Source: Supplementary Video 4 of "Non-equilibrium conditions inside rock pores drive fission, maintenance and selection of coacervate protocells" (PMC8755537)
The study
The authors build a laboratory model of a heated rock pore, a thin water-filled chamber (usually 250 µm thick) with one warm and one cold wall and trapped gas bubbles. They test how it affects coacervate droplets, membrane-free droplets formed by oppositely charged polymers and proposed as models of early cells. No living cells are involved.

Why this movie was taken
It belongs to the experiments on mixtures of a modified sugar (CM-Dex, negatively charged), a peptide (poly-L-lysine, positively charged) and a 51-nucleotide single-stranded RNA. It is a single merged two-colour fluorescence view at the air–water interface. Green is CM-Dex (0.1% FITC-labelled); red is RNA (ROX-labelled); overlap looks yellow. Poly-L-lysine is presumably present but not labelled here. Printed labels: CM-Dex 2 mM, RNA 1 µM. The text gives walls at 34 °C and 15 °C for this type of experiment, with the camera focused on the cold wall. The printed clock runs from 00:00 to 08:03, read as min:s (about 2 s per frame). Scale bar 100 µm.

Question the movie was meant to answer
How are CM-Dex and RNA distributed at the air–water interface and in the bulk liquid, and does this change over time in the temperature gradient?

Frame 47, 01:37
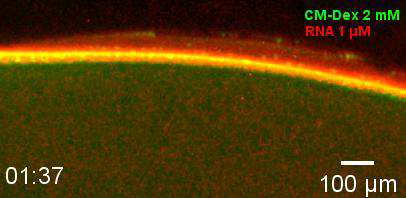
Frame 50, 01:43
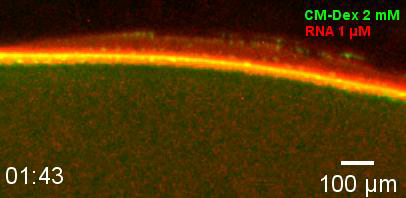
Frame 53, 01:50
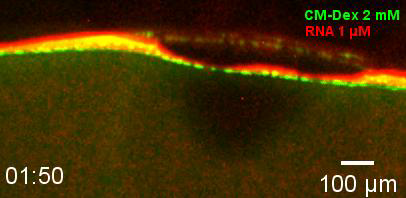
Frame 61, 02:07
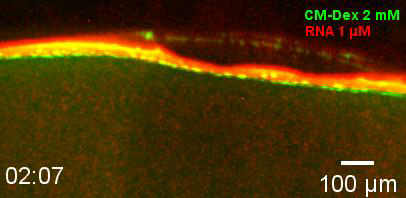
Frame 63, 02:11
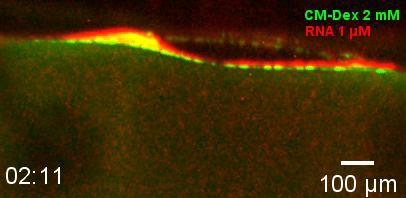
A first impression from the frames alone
One dewetting and dilution episode switches the layer from smooth to lastingly demixed. Seen: for the first 100 s CM-Dex and RNA form one smooth shared band behind an RNA rim, with no bead border. After film rupture and dilution at 01:43-01:50 the liquid side carries discrete CM-Dex-rich bodies. The band regains its thickness several times by 08:03 but never its smooth margin. Inference: the layer shows hysteresis. Brief dilution or salt loss may have pushed the mixed phase into two coexisting phases (RNA-rich and CM-Dex-rich, both perhaps with poly-L-lysine), or washed dense material out of the ruptured film into the layer as seeds that later growth keeps. The present structure would then depend on wet-dry history, not only on present composition. Only one transition is visible, so cause and coincidence cannot be separated.

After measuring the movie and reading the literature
Smooth edge layer turns into lasting droplets
A smooth polymer band at the water's edge became a lasting row of droplets in this one movie, but the change began before the diluting water arrived, the droplets appear to hold both sugar and RNA, and another movie from the same paper shows a similar change with no dilution seen beforehand.

First, the limits: there is one transition in one two-colour movie, no depth information, no labelled pLys and no colour-registration target. Cause cannot be tested here.

What is seen is real. The layer beneath the gas bubble is a smooth band for about 100 s, then carries a row of bright bodies on its liquid side until 08:03. Margin variation rises from noise level (0.034-0.043) to 0.17-0.18 and is still 0.132 in the last frame, while thickness recovers from 6 to about 18 px, against 19 originally.

The proposed cause does not fit the order. The dark pulse of condensed water appears at frame 53; the liquid is unchanged through frame 52. Granularity on the left passes baseline by frame 41, with the film intact. At frames 51-52 roughness is greatest where the wall film is thinning (rank r -0.57 and -0.80 over 18 adjacent bins), although 5 of 9 bins on the left, where most film remained, had also roughened. Against a purely gradual account, roughness jumps steeply from 50 to 53, so rupture, and possibly the pulse itself, adds something.

In Video 1, the only other movie of three with a smooth start, beads emerge from about 82 s with no dilution seen beforehand. Weak or off-screen pulses are not excluded, and it has no RNA channel. The paper presents this sequence as accumulation and fusion (Fig. 3c).

'Demixed' is not supported, nor strictly excluded. Red and green vary together along the bead row: median r 0.44, above 0.3 in 18 of 29 frames, mirrored control at most 0.28; in some frames there is no correlation. Saturated red hides ratios in 55-69% of bead peaks. A 3-px colour offset would explain the green border and fits wall deposits, but specks show none and the bead-row test does not favour it. The red rim varies between 5 and 16.5 px, so a constant offset cannot explain all of it. Fig. 5a-c shows the droplets in both channels.

Bead patterns survive 5 of 6 later strippings above control, one narrowly; the largest stripping erases the match. Part of the persistence is therefore retention, and part may be re-formation. Neither requires a hysteretic phase state.

Verdict: a true change, dated wrongly and read too far, and largely behaviour the paper shows. What remains is a one-event hint that wall-film collapse locally speeds droplet appearance. Replicate pores with unsaturated, registered, depth-resolved channels would decide it.

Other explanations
1. Dilution or salt loss gives two coexisting phases with hysteresis. For: change persists after 01:50; the largest roughness step coincides with frame 53, when the dilution is visible. Against: onset before dilution, Video 1, red-green co-variation in 18 of 29 frames. The co-variation does not exclude partial demixing. About 6%.
2. Film rupture is the necessary cause. For: rank r -0.57 and -0.80 between film and roughness. Against: left-hand granularity from frame 41 with film intact; no rupture seen in Video 1. About 12%; as a local accelerator, about 65%.
3. Focus or projection alone: beads were there but blurred. For: lower-edge gradient 18-21 before and 24-41 in many later frames, though as low as 8.5 at frame 63 and 16 at 150; camera focused on the cold wall; 2D projection. Against: smooth and beaded stretches in the same frame. About 7%; as contributor, about 30%.
4. A colour offset makes the green lower border. For: deposits, bands and beads; image splitter; a 3-px shift removes the border. Against: specks unshifted; bead-row test favours no shift; the red rim changes from 5 px (frame 10) to 16.5 (47), 6.5 (99) and 15 (229) at fixed thresholds, which a constant offset cannot do. About 60% for the green border; not an explanation of the whole red rim.

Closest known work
Nearest: PMC8755537 (opened). Same system and the same smooth-to-droplet sequence (Fig. 3c, Video 1), with RNA present in the droplets (Fig. 5a-c). Left as new: only the timing, in one event, of local bead appearance with collapse of the wall film.
PMC7592044 (opened, passages only): wet-dry cycling of PDADMA/PAA coacervates; starting morphology appeared regained on rehydration. Different polymers, in test samples and not at an interface; it does not test this system.
Not opened, abstract openings only: PMC10847435 (evaporating drop gives core-shell coacervates), PMC13648271 (phase separation at a receding contact line), PMC9828839 (two polyanions and a peptide, kinetically controlled multiphase transitions).

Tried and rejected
My earlier draft leaned on the best red-green correlation (0.87); across 29 frames the median is 0.42-0.44 and a 3-px shift is worse (0.27), so both the co-enrichment and the offset claims are weakened. Its statement that film-covered stretches stay smooth was too strong: 5 of 9 left bins were above 1.3 times baseline at frame 52. The first edge tracker gave false smooth spells; a local threshold partly fixed it, but the left side at frames 63-66 still fails. The first Video 1 darkness metric was confounded by text and the layer; its replacement detected main-movie pulses at 53, 63, 129, 150 and 203, missed 187 and barely registered 100. Bead counts and spacing from peak lists were unusable because of saturation duplicates. Literature searches gave no direct match for hysteresis at a coacervate contact line.

